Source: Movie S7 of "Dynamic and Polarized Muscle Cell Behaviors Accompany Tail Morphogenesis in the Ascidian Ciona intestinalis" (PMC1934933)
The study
The authors film muscle cells in living Ciona embryos during the tailbud stages, using fluorescent proteins targeted to nuclei or plasma membranes, and compare wild type embryos with embryos in which muscle development is perturbed.

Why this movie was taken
It shows a perturbed embryo. It carries sna>Bix, which misexpresses the Xenopus transcription factor Bix1 in muscle precursors. Green should be Tbx6b>GPI-GFP, a plasma membrane marker expressed in muscle cells (inferred from the matching figure; the movie caption does not name the marker). Plasmids are electroporated at the one-cell stage and uptake can be mosaic, so some muscle cells may be unlabelled. Grey appears to be transmitted light, showing the whole embryo; parts of neighbouring embryos are also in view. Single panel, confocal time-lapse. The printed clock runs from 00:00:00 to 01:22:30 (h:min:s), about 2.5 min per frame over 34 frames. No scale bar in the frames. Embryos can move or rotate during imaging.

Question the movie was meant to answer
What happens to the shape and arrangement of the labelled muscle cells over this period in a sna>Bix embryo?

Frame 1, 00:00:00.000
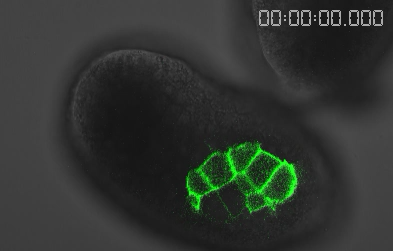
This is a Ciona tailbud embryo, in which the tail normally extends as notochord cells intercalate and the flanking muscle changes shape alongside them. In wild type larvae each side carries a small, nearly invariant set of mononucleate muscle cells, which stop dividing, line up in rows beside the notochord and lengthen along the tail as myofibrils form. Here the sna promoter drives Bix1, a Xenopus mesendoderm regulator, in muscle precursors, so the movie tests whether they can still take on muscle shape and order.

The precursors have kept enough muscle identity to run the Tbx6b driver, presumably the source of the membrane GFP. About eight labelled cells form a cohesive patch in the posterior half, behind the broad, rounded end that is probably the trunk. They are blocky polygons with broad shared borders, curving in an arch rather than forming straight rows, and the most posterior cell bulges outward. Short spikes at some outer corners may be protrusions or membrane of cells cut at their edge. Inside the arch lie dim cells separated by a faint membrane, probably weakly expressing or unlabelled neighbours. The tail is still short and thick, so early stage alone could explain the compact shapes; one frame cannot show a Bix1 effect.

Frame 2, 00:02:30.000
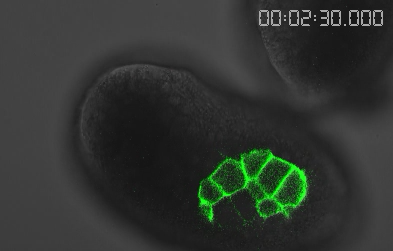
The labelled muscle cells hold together as one sheet with the same neighbours; over these 2.5 minutes no cell divides, swaps partners or leaves the arch. Most of the displacement belongs to the whole embryo, since the trunk and the patch shift together with a slight turn, so it is not muscle migration.

The clearest change in shape is in the small cell at the inner posterior end, which goes from angular to nearly round. Greater cortical tension or weaker adhesion to its neighbours could round it, as could preparation for mitosis, but a slightly different optical section through the turning embryo would look much the same. The two larger cells near the crown of the arch also show a somewhat clearer notch between their outer ends, while their shared border stays intact. The posterior cells keep long, straight contacts, suggesting that adhesion remains strong. No alignment or lengthening along the tail is detectable yet, and the interval is too short to call that a defect.

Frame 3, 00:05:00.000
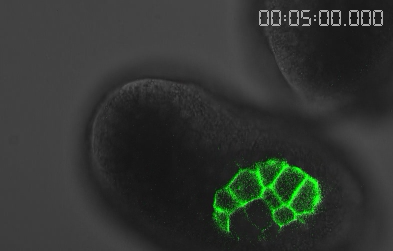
The muscle sheet keeps the same eight labelled cells and the same neighbours, again with no division, partner exchange or lengthening along the tail. Trunk and muscle are displaced together, so the embryo is drifting and the cells are not migrating within it.

The small inner posterior cell is angular again, with flattened borders against its neighbours. Its rounding at 00:02:30 was therefore brief or an effect of the optical section, and mitotic rounding now looks unlikely. Two small cells become better outlined by Tbx6b>GPI-GFP together: the wedge cell just anterior to it, which fills the inner angle between the larger cells, and the cell at the trunk-side end of the arch, which opens from a sliver into a small closed outline. Since they lie at opposite ends of the group, a slightly different focal plane probably explains both better than new boundaries or growth.

The straight shared borders and tight corners fit a cohesive, mechanically balanced tissue. Sna>Bix has not broken up this group so far, but five minutes is too short to judge whether elongation has failed.

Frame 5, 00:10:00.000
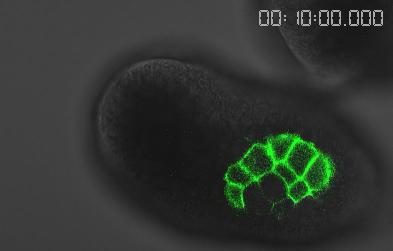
The labelled muscle cells stay locked in one arch of the same eight, with no division or partner exchange. The patch moves with the trunk, and in the latest jump with the neighbouring embryo too, so the displacement is not muscle migration.

Two outlines change progressively. The wedge cell opens into a sharply bounded oblong between the larger posterior cells and the dim interior, gaining about a fifth in area since 00:05:00 while its proportions stay about two to one, so it is not clearly lengthening. The cell at the trunk-side end also enlarges by about a third. Both fit a focal plane moving deeper into cells already present. The diffuse Tbx6b>GPI-GFP along the outer face of the most posterior cell suggests membrane cut obliquely, so a slow tilt is likely.

One of the dim inner cells now looks rounder, and the muscle borders curve smoothly around it. It therefore probably fills the arch as an intact, weakly expressing or unlabelled cell and helps shape the inner edge. The three large cells from the posterior crown rearward are still wider across the tail than long along it, so muscle elongation has not begun in this plane.

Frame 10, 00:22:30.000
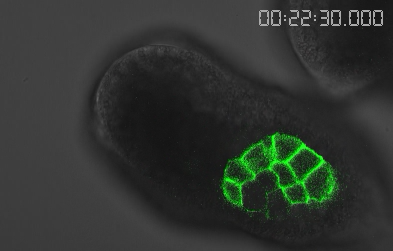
The dim cells inside the arch change shape most, while the eight labelled muscle cells keep their neighbours. The rounded inner cell holds its near-circular outline until about 15:00, then loses it abruptly by 17:30, and the space narrows as the wedge cell's inner face buckles. The next dim cell, toward the trunk, then becomes strikingly round and is angular again by 22:30. Successive mitoses would look like this, but no furrow or daughter pair is resolved, and normal Ciona muscle precursors finish dividing in the neurula (PMC8688927). Local squeezing or a tilting section remains possible; the anterior crown cell fits tilt, as diffuse Tbx6b>GPI-GFP spreads across its face as if its membrane were grazed.

The muscle cells yield to this without separating. The wedge and small inner posterior cells become broader blocks, and the outer edge smooths as the notch near the crown fades. The posterior outer cells also begin to lose their cross-tail elongation: the most posterior one goes from about 0.7 to 0.9 times as long as wide. The trunk tip and rear of the patch move about 5% apart. This may be the first sign of axial reshaping, although tilt could contribute.

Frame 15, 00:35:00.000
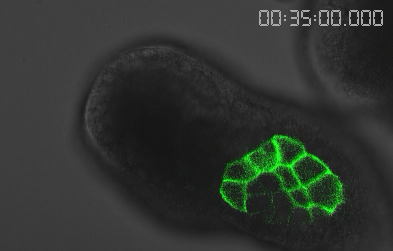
The arch is opening and its posterior cells are losing their cross-tail elongation. The two large cells behind the crown reach about equal length and width, and the inner posterior cell narrows to about 1.4 times as long as wide along the tail. The cell at the trunk-side end broadens, the trunk–tail constriction deepens, and the trunk tip and rear muscle edge move about 6% apart. This suggests modest axial extension, although tilt could contribute.

At the crown, the muscle cells in section are changing. The anterior crown cell stays covered by diffuse Tbx6b>GPI-GFP and loses about half its area, while a small bordered compartment appears between it and the posterior crown cell and enlarges by 35:00. The first cell is probably leaving the plane as a neighbour enters; a division is less likely because no furrow appears and normal Ciona muscle is postmitotic by now (PMC8688927).

Under the arch one dim cell is a wide oval by 25:00, and thin borders outline several compartments by 35:00. Faint dividing lines were already present, so a shifting section explains these as well as divisions would. Their weak label leaves their identity open.

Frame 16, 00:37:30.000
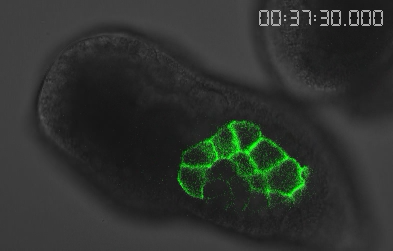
The muscle sheet remains cohesive, but its crown is resolved differently from one view to the next. The anterior crown, split at 35:00 into a fading, diffusely labelled cell and a growing compartment, now reads as a single cell, and the trunk-side cell beside it is larger. Eight main outlines remain, but the anterior crown cell may be one that has newly entered the section. The large jump in position is not muscle behaviour, because the neighbouring embryo moves by a similar amount; the field was probably repositioned, perhaps with some refocusing.

At the rear, the most posterior muscle cell now carries a small rounded profile on its outer face, enclosed by Tbx6b>GPI-GFP membrane where there was none before. It could be a bleb or short protrusion, but the bright membrane on its inner side also fits the tip of another labelled cell entering the section.

Among the dim inner cells, the crossed borders give way to one rounded compartment and several oblique, broken lines. Such an abrupt change, while the inner posterior muscle cell also blurs, points to a shifted plane. The large muscle cells are still polygonal and about as long as wide.

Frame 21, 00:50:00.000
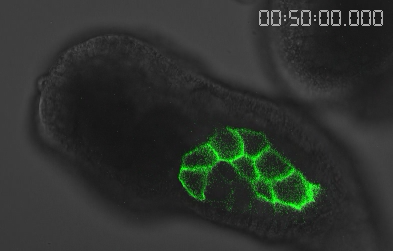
The posterior muscle cells begin to slide past one another and lengthen along the tail. The border between the wedge and inner posterior cells shrinks by about a third, while the inner posterior cell gains contact with the large cell beside it, so an inner and an outer file become recognisable. The inner posterior cell lengthens from about 1.3 to 1.7 times its width, and the two large outer cells pass from equal proportions to slightly longer than wide. The trunk tip and rear of the patch move about 5% farther apart. Junction remodelling with cell elongation fits these coordinated changes, though tilt may add to them.

Behind the most posterior cell, the round outer profile enlarges by 40:00 and a second, fainter compartment appears beside it. The cell's own bright border runs unbroken in front of both, so they are more likely tips of neighbouring labelled cells than blebs. Both shrink or lose definition by 50:00, leaving dense Tbx6b>GPI-GFP at the rear.

At the crown, the anterior cell broadens and its border bows into its neighbour, perhaps from unequal tension or pressure. The dim inner cells show no division.

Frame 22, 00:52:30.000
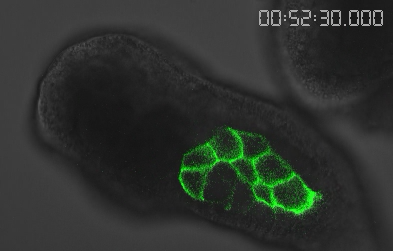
The rear of the most posterior muscle cell now shows one thick, smoother band of Tbx6b>GPI-GFP, with only a small tip beyond it. Because separate profiles lay against this face a few minutes ago, the band probably combines the cell's own border with membrane of neighbouring labelled cells that have mostly left the section. Retraction of a lobe by cortical actomyosin, piling up surplus membrane, is a less likely alternative.

Inside the arch, the faint border beneath the small pocket at the crown fades, and the pocket now reads as part of one taller dim compartment. Fusion is unlikely; that weak membrane has probably left the focal plane, which again argues against reading divisions from these cells.

None of the eight outlined muscle cells divides. The staggered arrangement persists, with the wedge and inner posterior cells as an inner file beneath the larger outer cells. The inner posterior cell stays about 1.7 times as long as wide along the tail. The posterior edge shifts only slightly farther rearward, so this short interval adds little extension.

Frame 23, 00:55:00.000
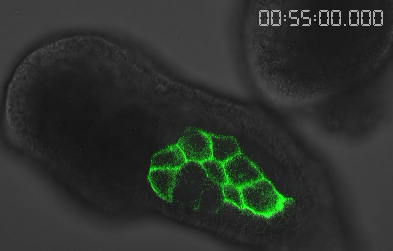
The muscle sheet holds its staggered inner and outer files in this interval, with no division. The wedge and inner posterior cells now share only a short border, and the inner posterior cell lies along the large outer cell, about 1.8 times as long as wide. The most posterior outer cell is just longer than wide along the tail. The changes since 00:52:30 are small but continue the direction already set, as expected of gradual remodelling.

At the crown, the border between the two cells still bows toward the more posterior one. It looks slightly straighter, but by too little to show that pressure or tension has become balanced. The posterior crown cell is better outlined.

At the rear, the thick Tbx6b>GPI-GFP band persists and a small, faint tip still projects beyond it, which fits the end of another labelled cell lying against this face better than a withdrawing lobe.

The faint border between the dim inner cells is reduced to fragments, again without a furrow. The neighbouring embryo moves along with this one, so the large displacement is not muscle migration.

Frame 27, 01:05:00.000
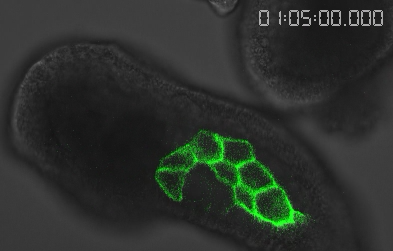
The posterior muscle cells keep lengthening along the tail while the two files slide. Over these ten minutes both large outer cells reach about 1.2 times as long as wide and the inner posterior cell nearly 1.9. The wedge and inner posterior cells keep only a short shared border, as the inner posterior cell lies farther along the large outer cell and the wedge gains contact with the posterior crown cell. The border between the two crown cells shortens by about a fifth. Such coordinated junction changes suggest intercalation-like remodelling without loss of cohesion, although tilt may alter the apparent contacts.

At the crown, the posterior cell broadens by about a tenth into a sharp-cornered polygon; the anterior one swells briefly near 57:30, then returns to its earlier size.

At the rear, the faint tip shrinks and the thick Tbx6b>GPI-GFP band thins by 01:02:30, then a small profile appears at the same corner by 01:05:00. Its return to one spot fits another labelled cell's tip re-entering the section.

No cell divides. The trunk tip to rear muscle distance grows only about 2%, so local reshaping outpaces whole-embryo extension here.

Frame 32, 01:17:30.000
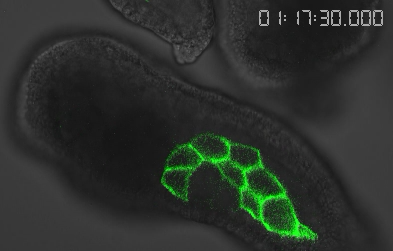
Muscle elongation now includes the crown as well as the posterior limb. Between 01:05:00 and 01:17:30 both crown cells lengthen along the arch to about 1.5 times their width, the anterior one as a smooth, low dome, and their shared border shortens further. The two large outer cells reach about 1.35 times as long as wide along the tail, and the inner posterior cell about 2. The posterior crown cell's area dips, but its shape change is sustained, so fluctuating tension alone is a poor explanation. Intrinsic cell lengthening and stretch from the extending tail both fit; slow tilt may exaggerate either.

The inner file continues to slide along the outer one: the wedge and inner posterior cells barely touch, and the inner posterior cell gains still more border with the large outer cell. The trunk tip and rear edge move about 4% farther apart, and no cell divides.

Behind the most posterior cell, the small profile sharpens by 01:07:30 and becomes a lasting tapered point filled with Tbx6b>GPI-GFP by 01:17:30. A protrusion would fit, but the bright membrane still crossing its base favours the tip of a further labelled cell coming into section.

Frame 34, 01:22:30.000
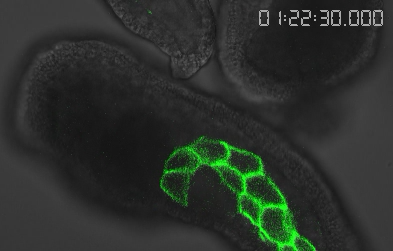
Further labelled muscle cells probably lie behind the most posterior cell, and they are now coming into the section. The tapered point opens by 01:20:00 into a hollow, membrane-bounded profile, with a second small compartment beside it under the same cell, the paired arrangement seen at about 00:40–00:45. By 01:22:30 both have clear Tbx6b>GPI-GFP borders, though the image edge cuts them off. The most posterior cell's outer face turns diffuse, as obliquely cut membrane would, so part of its narrowing is probably tilt. A new division cannot be formally excluded.

The muscle sheet ends as a curved trunk-side end joined to a posterior limb of two staggered files. The wedge lies beneath the posterior crown cell and only just touches the inner posterior cell, which now borders the large outer cell along much of its length. The crown and posterior cells are about 1.6–2.3 times as long as wide, mostly aligned with the arch or tail. Over 82 minutes these sna>Bix cells therefore remain cohesive and lengthen moderately without resolved division, but do not become slender. Whether Bix1 slowed or altered this needs stage-matched wild type embryos.

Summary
In Ciona, 18 mononucleate muscle cells on each side flank the notochord and stop dividing in the neurula (PMC8688927), so tail muscle must be shaped by existing cells. Here the sna>Bix muscle precursors still drive the presumed Tbx6b>GPI-GFP marker. Eight labelled cells begin as a compact arch whose large posterior cells are wider across the tail than long (00:00:00). They become about as long as wide by 00:35 and longer than wide by 00:55, reaching 1.6–1.8 times by 01:22:30. The arch opens into a posterior limb of two staggered files, and trunk tip to rear of the patch grows by roughly 30%, although tilt may contribute. No division is resolved. At the anterior crown, one labelled cell fades as another compartment enlarges (00:22:30–00:37:30), so that outline may not be the same cell throughout. Dim inner cells rounded at 00:15–00:22, but division was never shown. The rear profiles, paired at 00:40–00:45 and again from 01:20, are probably tips of further labelled cells.

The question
This movie answers it largely, for one embryo. The labelled cells stay cohesive but reorganise: the compact arch at 00:00:00 and 00:10:00 opens by 00:37:30, and by 00:55:00 and 01:22:30 its posterior limb is a two-file band, while its trunk end still curves. Cells shift from cross-tail to moderate lengthwise elongation, but none becomes a long, slender muscle cell. In the study's wild type Movie S6, measured muscle cells go from 1.2–1.8 to about 2.4–4.5 times as long as wide in 64 minutes, but that embryo starts with a longer tail. Weaker elongation here is therefore suggestive, not proof of a Bix1 effect. Focal shifts limit shape measurements, possible mosaic labelling hides cells, and the rear cells leave the field.

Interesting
First, the inner file slides against the outer one. The wedge–inner posterior border shrinks to less than a quarter of its 00:22:30 length, the inner posterior cell's contact with the large outer cell grows about fivefold, and the border between the crown cells shortens by about 40% after 00:37:30. Junction remodelling could extend the muscle without complete loss of cohesion. Confidence is moderate; test with 3D membrane tracking and myosin inhibition.

Second, the large cells pass from cross-tail to lengthwise elongation, posterior cells first and crown cells mainly after 01:00. This could be intrinsic or passive stretch by the extending tail. Confidence is moderate, since tilt affects single sections; test with volume imaging, a myosin reporter and ablation of muscle or notochord contacts.

Third, the dim inner cells change shape, but their faint borders are gone by 01:22:30. They may be weakly labelled muscle precursors, Bix1-altered cells or another tissue. Confidence in any identity is low; test with a ubiquitous membrane marker, nuclear labels and muscle, notochord and endoderm markers.

